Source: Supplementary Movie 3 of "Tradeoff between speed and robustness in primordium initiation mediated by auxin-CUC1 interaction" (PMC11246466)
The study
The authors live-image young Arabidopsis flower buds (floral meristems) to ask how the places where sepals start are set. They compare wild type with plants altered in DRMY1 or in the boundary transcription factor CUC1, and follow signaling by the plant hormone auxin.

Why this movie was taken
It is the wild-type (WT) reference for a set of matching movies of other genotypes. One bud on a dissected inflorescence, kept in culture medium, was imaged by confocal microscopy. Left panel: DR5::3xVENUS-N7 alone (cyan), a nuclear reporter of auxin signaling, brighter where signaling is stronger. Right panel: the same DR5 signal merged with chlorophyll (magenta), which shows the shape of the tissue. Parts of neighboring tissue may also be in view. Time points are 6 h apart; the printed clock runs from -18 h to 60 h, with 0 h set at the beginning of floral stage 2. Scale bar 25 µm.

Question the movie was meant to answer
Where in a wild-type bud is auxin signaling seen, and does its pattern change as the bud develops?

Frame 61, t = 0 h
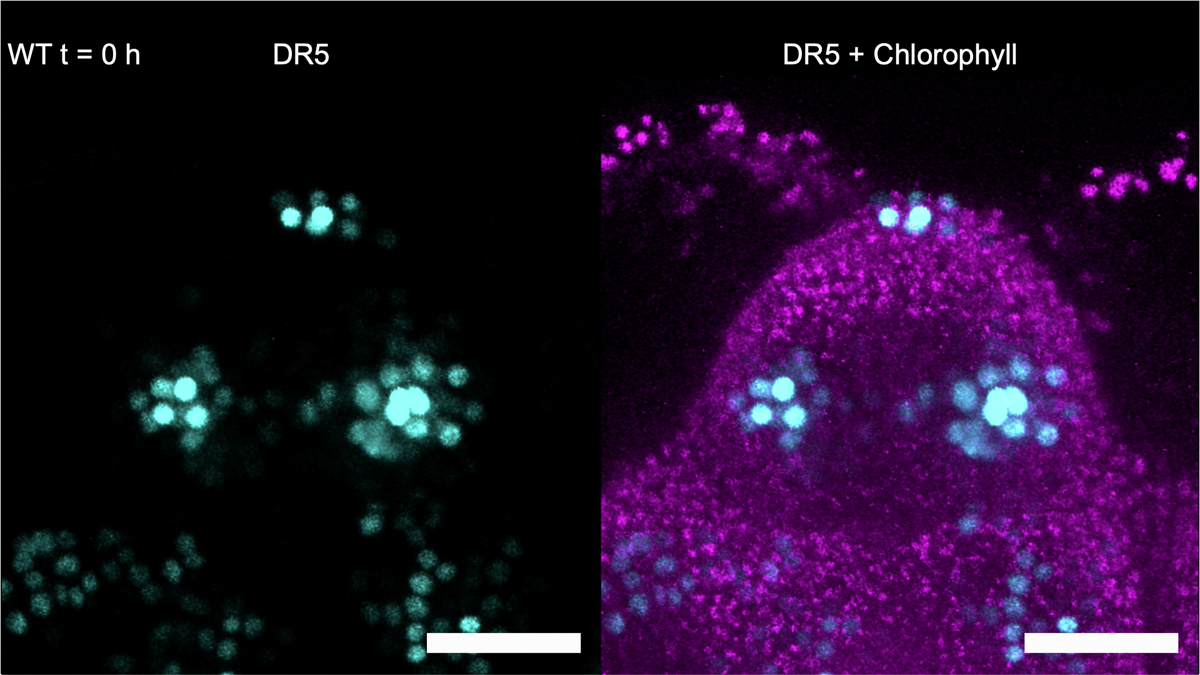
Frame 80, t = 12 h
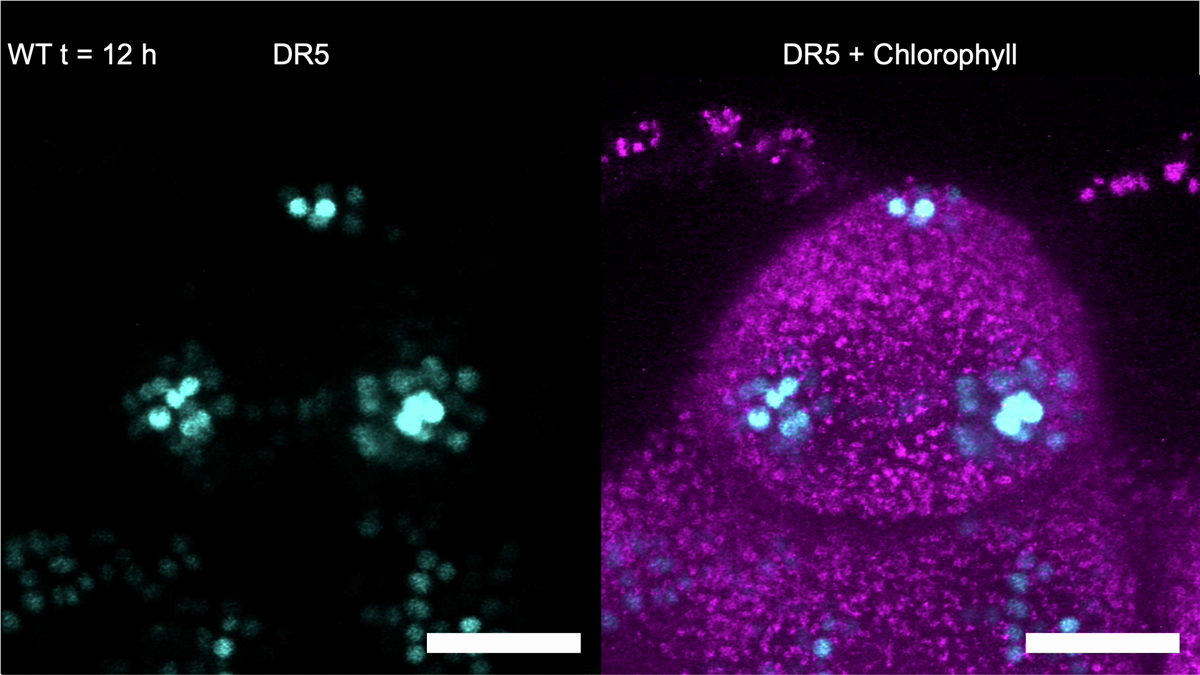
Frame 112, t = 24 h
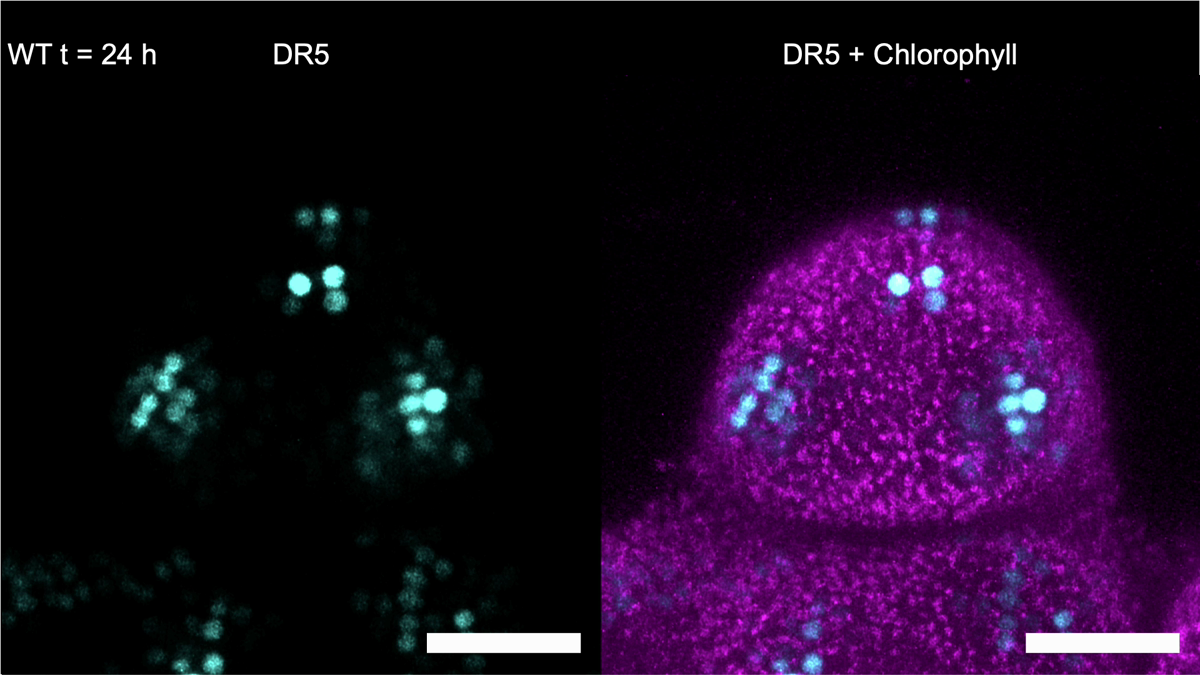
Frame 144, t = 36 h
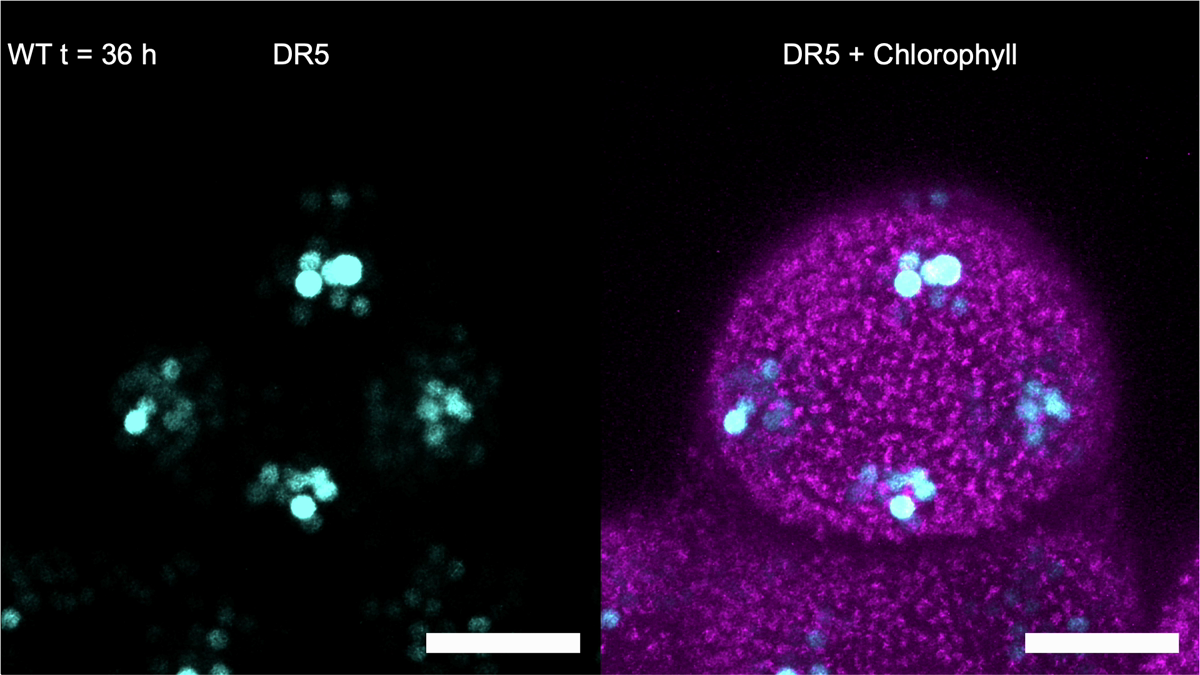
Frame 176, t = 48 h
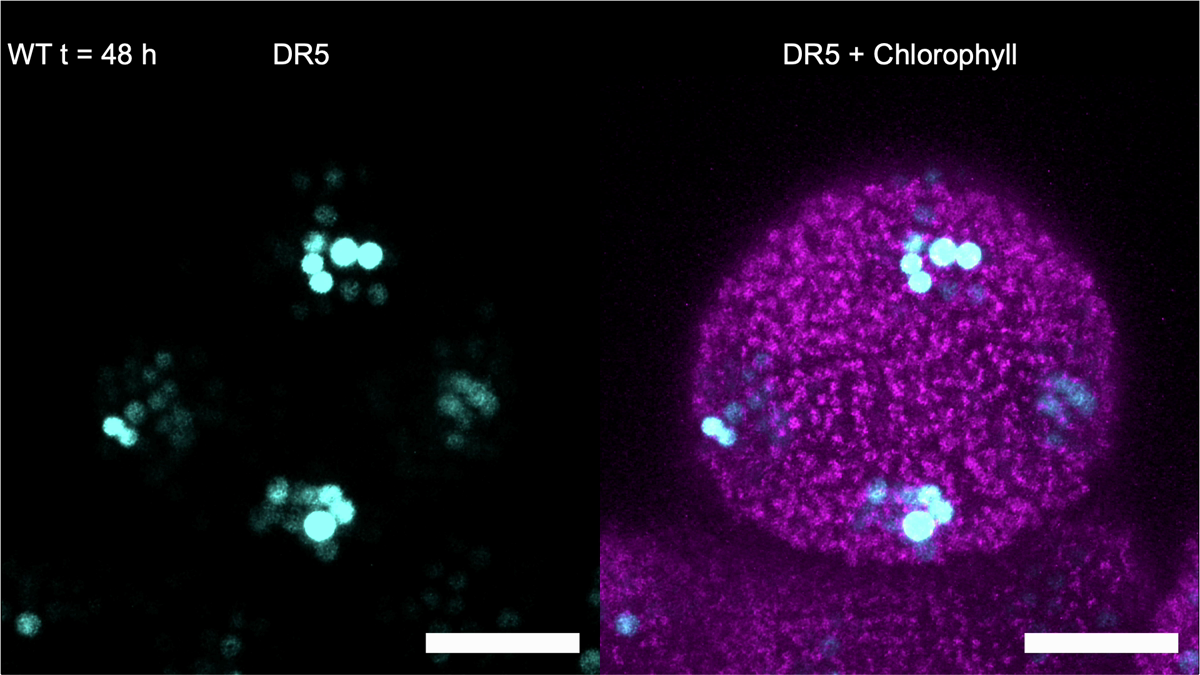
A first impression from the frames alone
Both late auxin foci seem to start in one cell nearer the bud centre, then peak in cells closer to the margin. Frames: the first outer responder at 18 h is a single modest nucleus. By 24 h the two strongest nuclei lie several µm farther out, although the bud outline, tip pair and lateral sites have moved little. The first inner responder at 30 h also lies centrally of the dominant nucleus at 36 h, by roughly 6 µm as read from the scale bar. Inference: the pioneer cell may not become the peak. The response could be handed outward as a convergence point moves or sharpens, or the pioneer could be displaced by local growth. The notes describe the single-nucleus starts but not this matching outward offset.

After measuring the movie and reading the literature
Sepal auxin peak forms outside first responding cell
In one wild-type Arabidopsis bud, the first cell to show auxin response at the future outer sepal, and probably also at the inner sepal, is overtaken within six hours by a neighbour nearer the bud edge, but buds of other genotypes show this only later, unclearly, or not measurably.

A future sepal could be set by one cell that becomes its auxin peak, or by a peak that forms in other cells. In the single wild-type bud filmed, the reader saw both late foci begin in one inner nucleus and peak farther out. That picture is real at 2 of 2 sites.

One premise was wrong. Although the outline hardly changes, chlorophyll texture on the dome slides about 2.3 µm outward between 18 and 24 h. I used that texture to predict where each pioneer goes; on nuclei of obvious identity the method errs by 0.3-0.6 µm. At the outer site it lands about 1 µm from a modest, unclipped nucleus and 4.6-7.1 µm from the two bright ones. The pioneer stays at 43, 67 and 60 units while the peak reaches 105 and then 146, clipped, before any apparent division of the pioneer. At the inner site, 8 of 8 settings place it 0.6-0.9 µm from a nucleus beside the peak and 4.9-6.2 µm from the peak itself; that nucleus is also bright, so this case is probable, not firm.

Generality failed as first claimed. Among single-nucleus starts in other genotypes, 0 of 2 resolvable sites switch within 6 h. Later, an outer cell clearly overtakes at drmy1 outer (115 versus 140 at 30 h), but the pioneer stays bright. Three sites are mixed: in drmy1 cuc1 inner the more central cells are brighter until 42 h, in cuc1 inner the outer of two starters is outward of the peak until 48 h, and in 5mCUC1 inner much of the shift is sideways. Two sites cannot be tracked and two were not tested. I withdraw the statement that CUC1 is not required.

What is seen is a change of the brightest cell. What is untested is the cause: auxin transport, competence, reporter lag and single-cell DR5 noise (PMC12092670) all remain, and noise is nearly as likely as a moving maximum. PIN1 does converge on the incipient outer sepal by mid-stage 2 (Supp. Fig. 6), which is compatible but not a test.

The paper shows this bud in Fig. 4e without 24 h and sums DR5 by angle; Figs 5 and 7 sample every 24 h; moving maxima are reported only in 5mCUC1. The nearest precedent is centrifugal auxin waves through shoot-apex cells (PMC7205470). What remains new is one tracked wild-type bud. Several wild-type buds imaged every 1-2 h with a membrane marker would decide it.

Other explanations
1. Growth, drift or tilt carries the pioneer out: explains about 2.3 µm of the outer offset, not identity; 0.07 outer, 0.15 inner.
2. Single-cell DR5 noise (PMC12092670 warns against per-cell use): a dim early cell and brighter neighbours could be chance. For: 0 of 2 resolvable mutant sites repeat the fast switch and the peak is also displaced sideways (6.3 µm at WT outer, 24 h). Against: both WT sites, and drmy1 outer later, go outward. About 0.35; nearly as likely as a real outward maximum.
3. Division lowers per-nucleus signal: cannot explain WT 24-30 h (pioneer 67, 60 before apparent division to 33+28), but may explain later fading, and possibly cuc1 outer (99 to 47+40 in one registration).
4. Depth or layer: projection could set a deeper nucleus outward on the flank; both bright outer nuclei move with surface chlorophyll to 0.3-0.5 µm, which argues against it but does not exclude it; about 0.15.
5. Reporter lag: the auxin maximum may have been outward already; untestable here.
6. Saturation: cannot make the unclipped outer pioneer modest, but makes ranks among bright cells (WT inner, drmy1 outer) uncertain.

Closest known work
PMC7205470 (eLife 2020; passages read), nearest: in the shoot apical meristem auxin maxima 'are not attached to specific cells' and travel as centrifugal waves faster than tissue. Same: outward motion relative to cells. Differs: inflorescence meristem, DII sensor, population data. Left as new: a tracked pioneer cell at WT medial sepal sites that does not become the DR5 peak, in one bud.
PMC3264561 (passages read): DR5 peaks at sepal initiation, later confined to L1 cells at sepal tips; compatible end point, no pioneer tracking.
PMC12092670 (passages read): noisy DR5 in floral meristems settling to four maxima; no radial handoff in passages read; supports the noise rival.
PMC4071828 (passages read): DRNL and DR5 domains differ at bract and flower sites; not this time course.
PMC4969039 (abstract only): PIN1 convergence formation in leaf outgrowths.

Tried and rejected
WITHDRAWN from the first version: 'seen in 4 of 4 other movies' and 'CUC1 is not required'; the counted tracks do not support either.
Measurements against the reading (a check unless noted): drmy1 cuc1 inner: the outer member of the starting pair stays rank 1 at 30 and 36 h, and brightness correlates with inward position at 36-42 h (rho -0.61 to -0.83); an outer cell leads only at 48 h (+9.5 µm). cuc1 inner starts with two nuclei, outer already brighter (48 v 27); the peak is outward of the central one (+3.8 to +8.7 µm) but inward of the outer one (-2.3 to -2.6 µm) until 48 h. 5mCUC1 inner: both starters tie for top at 18 h; overtaken at 24 h by +2.8 and +3.9 µm but 8.7 and 5.8 µm sideways, and for one the sign reverses at 36 h (-3.0). drmy1 outer: top at 24 h (143), then 115 v 140 at +4.6 µm, but stays bright (150 v 159 at 42 h), no fading. WT outer: brightness-radius rho is -0.20 at 30 h, positive only from 36 h; peak displaced sideways too. WT inner rho 0.90-1.00 at 36-42 h but 0.09 at 54 h.
Registration failures: cuc1 outer 18->24 gives different identities in two runs (0.4 µm to (273,274) with spread 7 px; 2.3 µm to another nucleus). drmy1 cuc1 outer 24->30 unstable, so the local-window track through that step in a check is not relied on. Local small-window registration missed WT inner, cuc1 outer and cuc1 inner.
Rejected: tip pair or outline as fixed reference; splice or duplicate frames as cause.

